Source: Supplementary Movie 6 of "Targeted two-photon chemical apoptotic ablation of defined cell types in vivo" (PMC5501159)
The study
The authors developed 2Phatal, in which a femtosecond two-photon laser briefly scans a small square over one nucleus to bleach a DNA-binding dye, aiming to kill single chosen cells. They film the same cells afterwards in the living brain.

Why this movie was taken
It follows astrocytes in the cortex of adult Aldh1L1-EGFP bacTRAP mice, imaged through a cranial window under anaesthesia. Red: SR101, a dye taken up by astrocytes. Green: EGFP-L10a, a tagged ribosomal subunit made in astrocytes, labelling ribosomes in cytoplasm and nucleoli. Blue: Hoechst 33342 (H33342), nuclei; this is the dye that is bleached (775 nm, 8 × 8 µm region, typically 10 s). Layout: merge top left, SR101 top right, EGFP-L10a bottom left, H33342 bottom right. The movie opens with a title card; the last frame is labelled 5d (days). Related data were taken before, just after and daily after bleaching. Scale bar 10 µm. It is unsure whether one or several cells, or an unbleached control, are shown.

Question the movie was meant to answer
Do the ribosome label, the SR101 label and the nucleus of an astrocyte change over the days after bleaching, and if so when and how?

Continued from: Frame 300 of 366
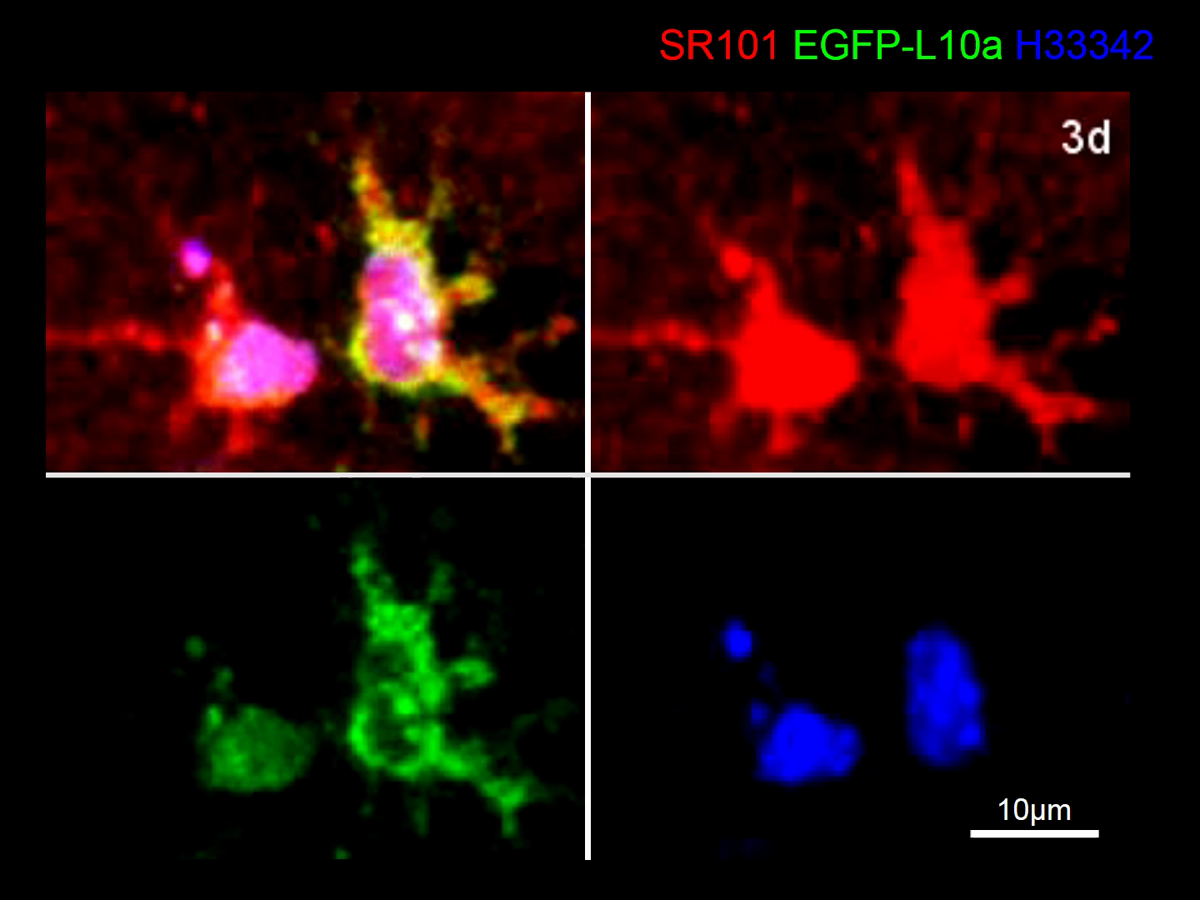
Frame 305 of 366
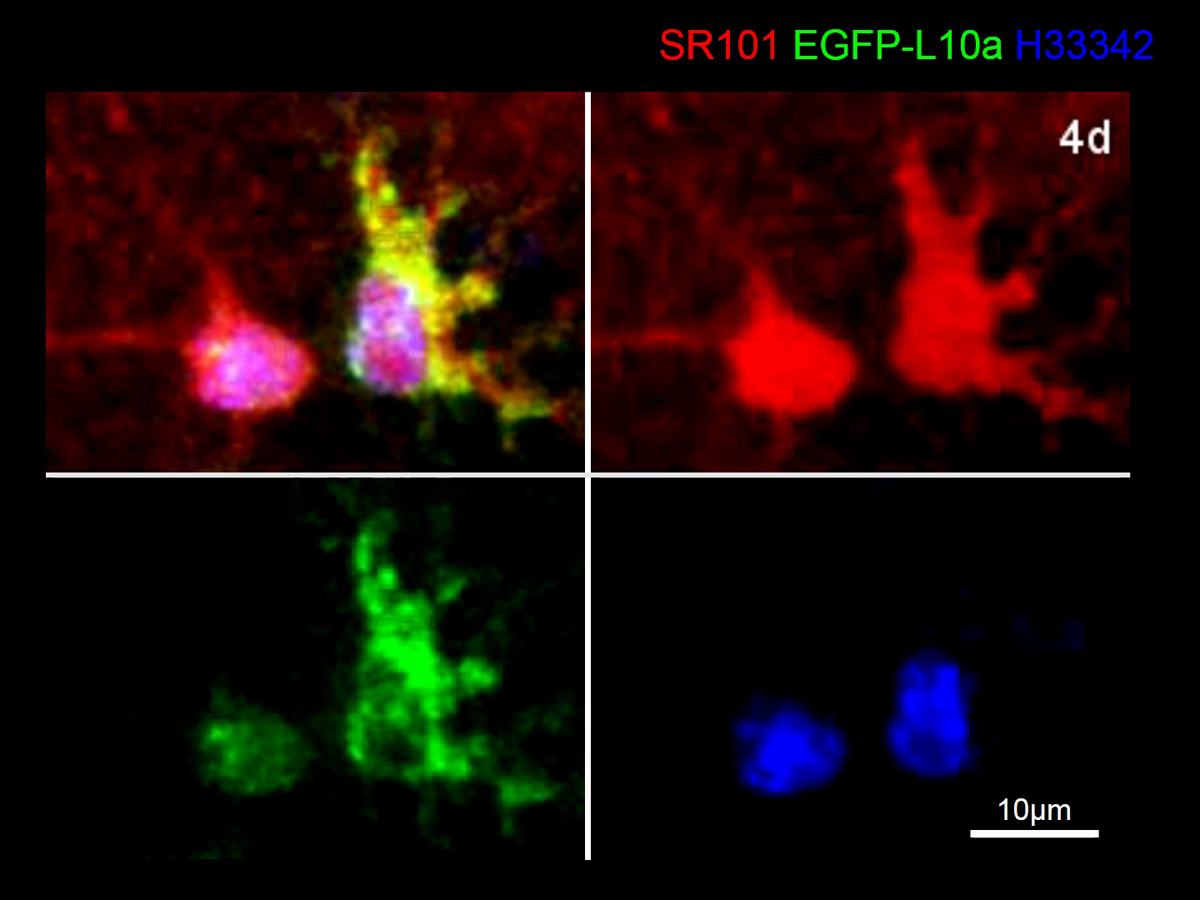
By four days the targeted astrocyte is losing its branches while its soma persists. The soma remains about 10 µm wide and is rounder, the upper process is a short taper, the two lower processes have nearly gone, and the long side process is thin and faint in SR101. The neighbour's branches also dim but keep their extent, so dye loading or focus can explain only part of this; the targeted cell is probably withdrawing or shedding processes.

The small Hoechst-positive body and nearby specks are gone. Microglia or other astrocytes could have cleared them, or they may lie outside this plane, since the neighbour's nucleus also appears shorter and its nucleolus less distinct. The targeted nucleus is no smaller than at three days, so my suggestion that it was starting to break up now looks weaker. Both nuclei are patchier, so this texture is not specific evidence of apoptosis.

EGFP-L10a is now a weak, grainy haze almost confined to the nucleus, with no nucleolus, while the neighbour keeps strong label. Ribosome label has thus not recovered, yet the targeted soma retains SR101.

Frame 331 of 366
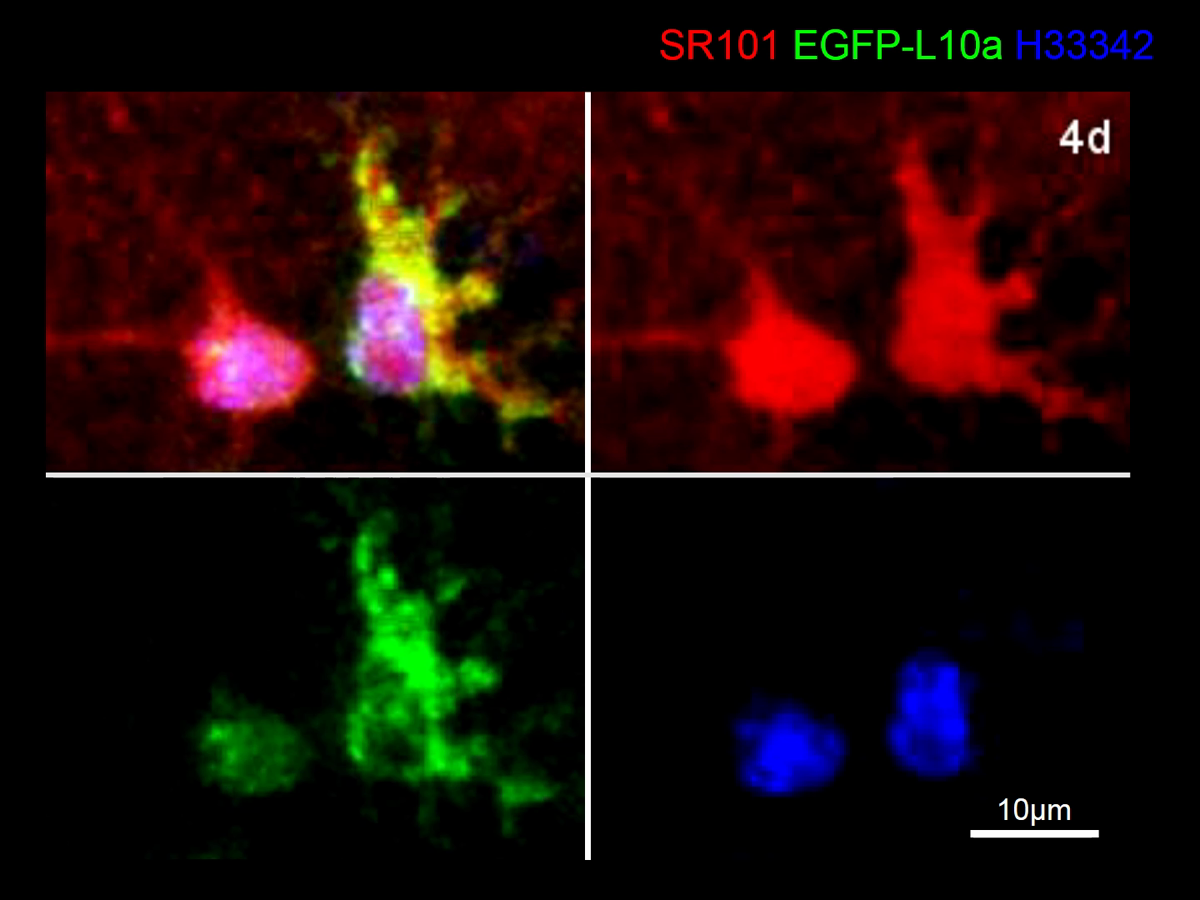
Neither astrocyte changes here, because the movie is still holding the four-day time point; the targeted cell's persistence through this stretch is not evidence that it has stabilised.

The held view does limit my suggestion of process withdrawal. The targeted astrocyte still appears to have one thin SR101-filled process running almost 10 µm away from its neighbour. It is much fainter than before bleaching, no longer clearly beaded and without visible EGFP-L10a, although it could belong to another cell passing behind. If it is the cell's own, retraction is partial, and ribosome label has gone from a branch that still exists. The targeted soma also holds more SR101 than its neighbour. Rounding could thicken the cytoplasm in the optical plane, or dye uptake could differ, but a leaky, ruptured cell is hard to reconcile with this. Four days after bleaching, ribosome loss is therefore clear, while death is not yet shown.

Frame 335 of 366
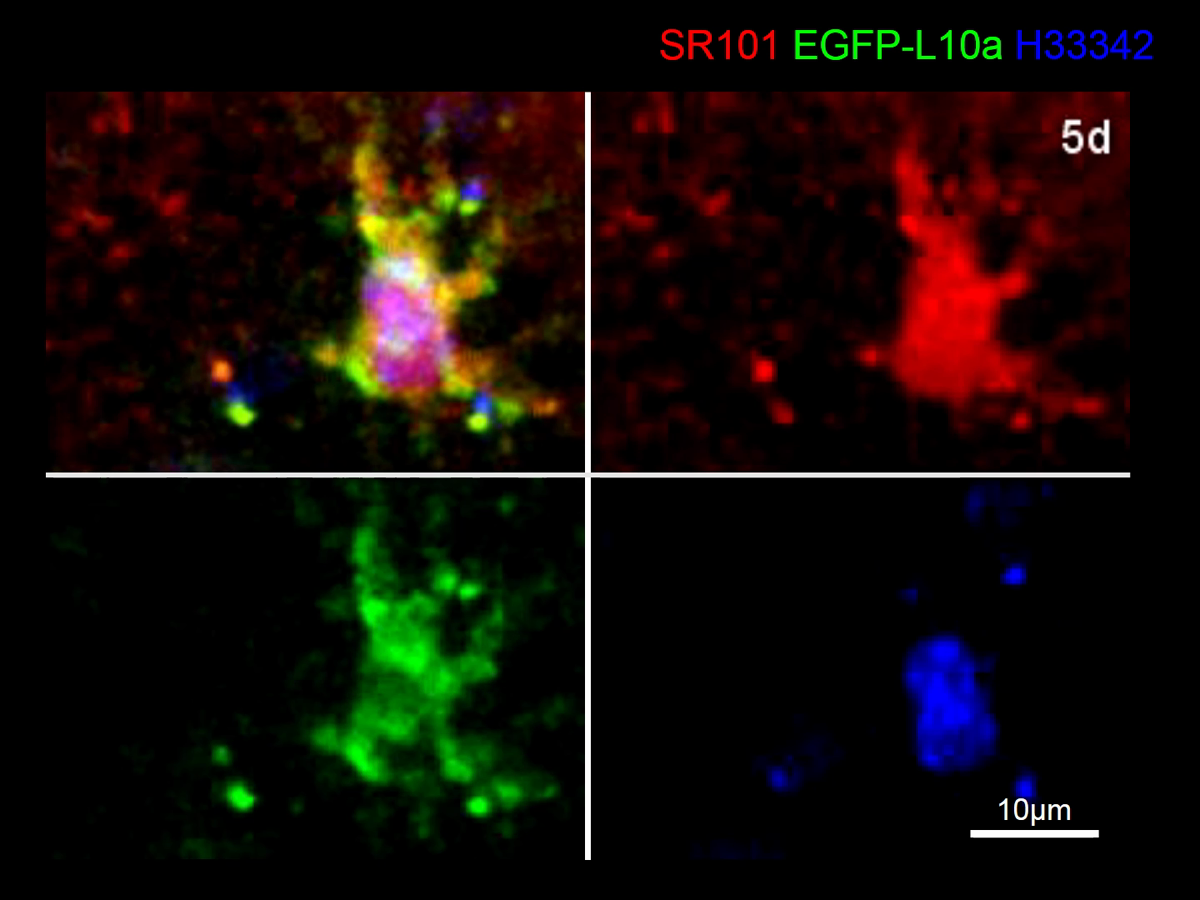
The targeted astrocyte disappears between four and five days, so a slow decline ends in a loss that takes a day or less. Its SR101-filled soma and residual EGFP-L10a haze are gone and only a very faint Hoechst trace marks where the nucleus lay, while the neighbour keeps its soma, nucleus and ribosome label. That makes failed dye loading or a large focus shift unlikely. The cell has probably died and been cleared by microglia or nearby astrocytes, though neither the collapse nor the engulfment was captured. The thin process has vanished too, as expected if it belonged to this cell.

A few bodies 1–2 µm across remain at its site, in varying mixtures of the three signals. They could be corpse fragments, but similar bodies sit around the neighbour, so autofluorescent lysosomes or debris inside phagocytes are also possible. Ribosome loss preceded disappearance by days and the processes beaded and thinned in between, which fits delayed, programmed death. Without clear chromatin condensation, apoptosis itself remains an inference.

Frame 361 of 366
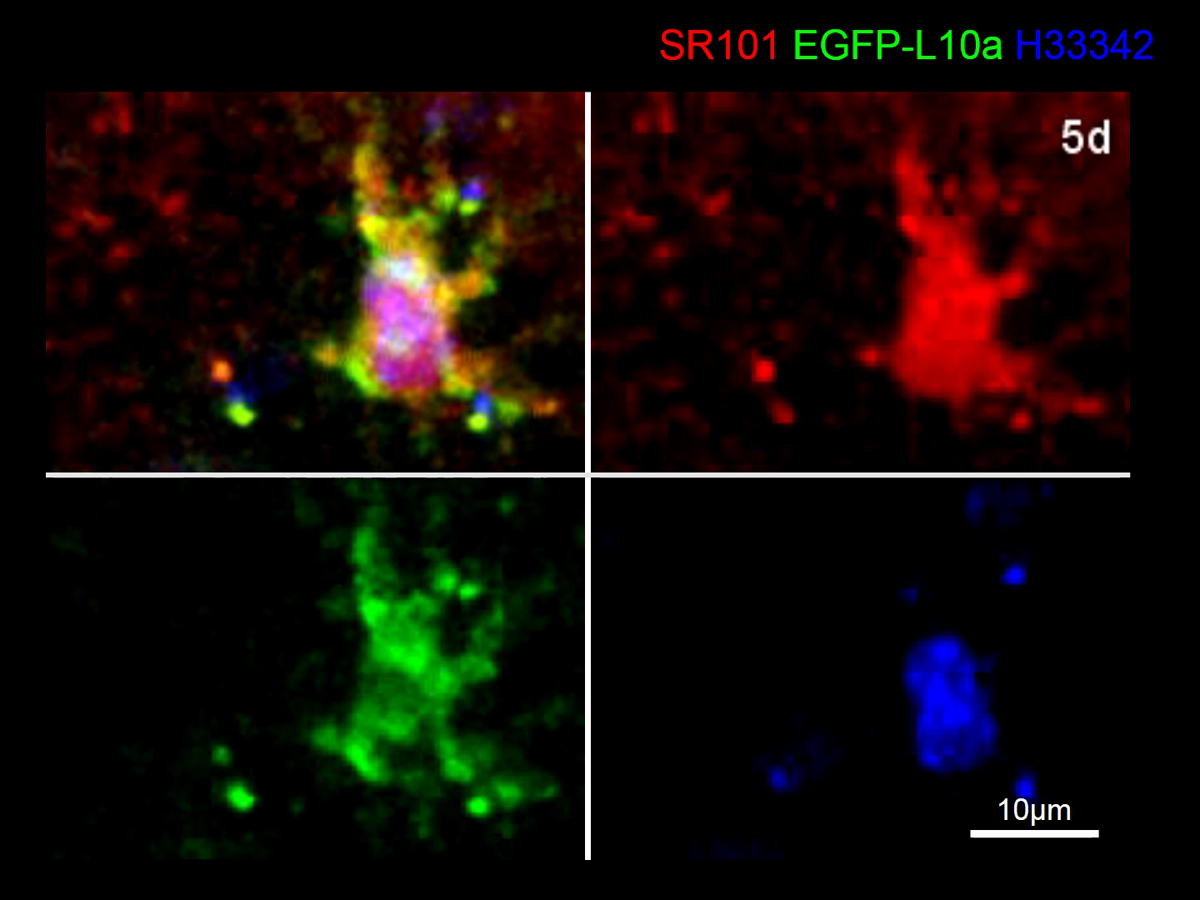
Neither the surviving astrocyte nor the site of the lost one changes here, because the movie is still holding the five-day time point. No biological time passes, so the hold cannot show whether the remaining bodies are being cleared or whether the neighbour is moving into the vacated territory.

The held view changes my reading of those bodies. At the empty site and at two places beside the neighbour, a Hoechst spot sits 1.1–1.4 µm to the same side of an EGFP-channel spot, which also carries SR101-channel signal. That repeated offset suggests single bodies emitting in all three channels, slightly misregistered, so the bodies beside the neighbour and at the empty site are probably of one kind. Autofluorescent lysosomes are possible, and microglial lysosomes do glow in young mouse cortex; but there the glow was seen under green, red and far-red but not violet-excited blue imaging (PMC10624656). The Hoechst-channel signal here therefore leaves DNA-containing debris inside phagocytes equally open, although two-photon excitation differs.

For this one cell, the sequence is therefore loss of nucleolar and most cytoplasmic ribosome label within a day, process beading and simplification at three to four days with SR101 and the nucleus retained in the soma, then disappearance by day five. The neighbour's survival supports cell-restricted damage and delayed death, but apoptosis is not directly shown.

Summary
Astrocytes assemble ribosomal subunits in nucleoli and translate in the soma and processes; EGFP-L10a reports both pools. Before bleaching (frame 153), two neighbouring astrocytes have dense ribosome label, SR101-filled branches and smooth nuclei. After the scan (frame 210), Hoechst dims and turns patchy in only one nucleus, while that cell keeps its form and most ribosome label. By one day it has lost its nucleolar spot and most cytoplasmic and branch label, probably because DNA damage stops rRNA synthesis and existing ribosomes are degraded; brain ribosomal proteins normally have a half-life of about 8 days (PMC8531293). Through days two to four a weak haze over the nucleus persists while the cytoplasm empties further. At day three its processes bead and a 2–3 µm Hoechst- and SR101-positive body lies along one of them; by day four most branches have gone, whereas the neighbour's remain. SR101 still fills the soma, arguing against rupture, and the nucleus shows no progressive collapse. Between days four and five the cell disappears, probably dying and being cleared by phagocytes, which are unlabelled here. The neighbour survives. Changes within each labelled day are only held images, so timing is resolved to about a day.

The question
Partly answered. In the bleached astrocyte, EGFP-L10a falls by more than half by day one (frames 210 and 214) and does not recover (frames 244, 275, 305). SR101 stays in the soma through day four, with uneven session-to-session brightness, but its processes bead and thin at days three to four (frames 275, 305); the soma is lost by day five (frame 335). Hoechst drops by at least two fifths at bleaching and is bright again by day one. Specks appear beside the nucleus at day two, and its outline is about a fifth smaller at day three but no smaller at day four. Only a faint patch and small bodies remain at day five. The order, ribosome label first, then processes, then soma and nucleus, is clear for this one cell. Mechanism is not: the beading and the small body fit apoptosis, but chromatin fragmentation and engulfment were not convincingly captured, and one unbleached neighbour is the only control.

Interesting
First, residual EGFP-L10a lies over the nucleus without a nucleolus. It strengthens between days one and two while the cytoplasm dims, reaching about the nucleoplasmic level seen before bleaching. Unassembled L10a may be retained or accumulate there after nucleolar stress. In HeLa cells unassembled ribosomal protein is normally destroyed in the nucleus, and its build-up is greatest when both rRNA synthesis and proteasomes are blocked (PMC1885954), so failing nuclear proteolysis is a possible second fault. Confidence is moderate; out-of-focus cytoplasm could contribute, though the cytoplasm beside the nucleus is dimmer than the haze. Nucleophosmin or fibrillarin staining, nascent-rRNA labelling, a proteasome reporter and z-stacks at 6–24 hours would test it.

Second, the astrocyte persists for about three days after losing most ribosome label, then vanishes within a day, its processes failing before its soma. Existing proteins may sustain it until a death threshold is crossed, with thin branches, far from the nucleus, giving way first. The delay is clear here, its cause a guess. Hourly imaging from day two to day five with caspase and annexin V reporters, plus labelled microglia and astrocytes, would show how it dies and who clears it.

Third, the neighbour's ribosome label is hazier at day five, and small multi-signal bodies like those at the empty site surround it. It or nearby phagocytes might be taking up debris, but confidence is low: focus or lysosomal autofluorescence could explain both. Later imaging, lysosomal markers, spectral imaging and distant unbleached controls would distinguish these.

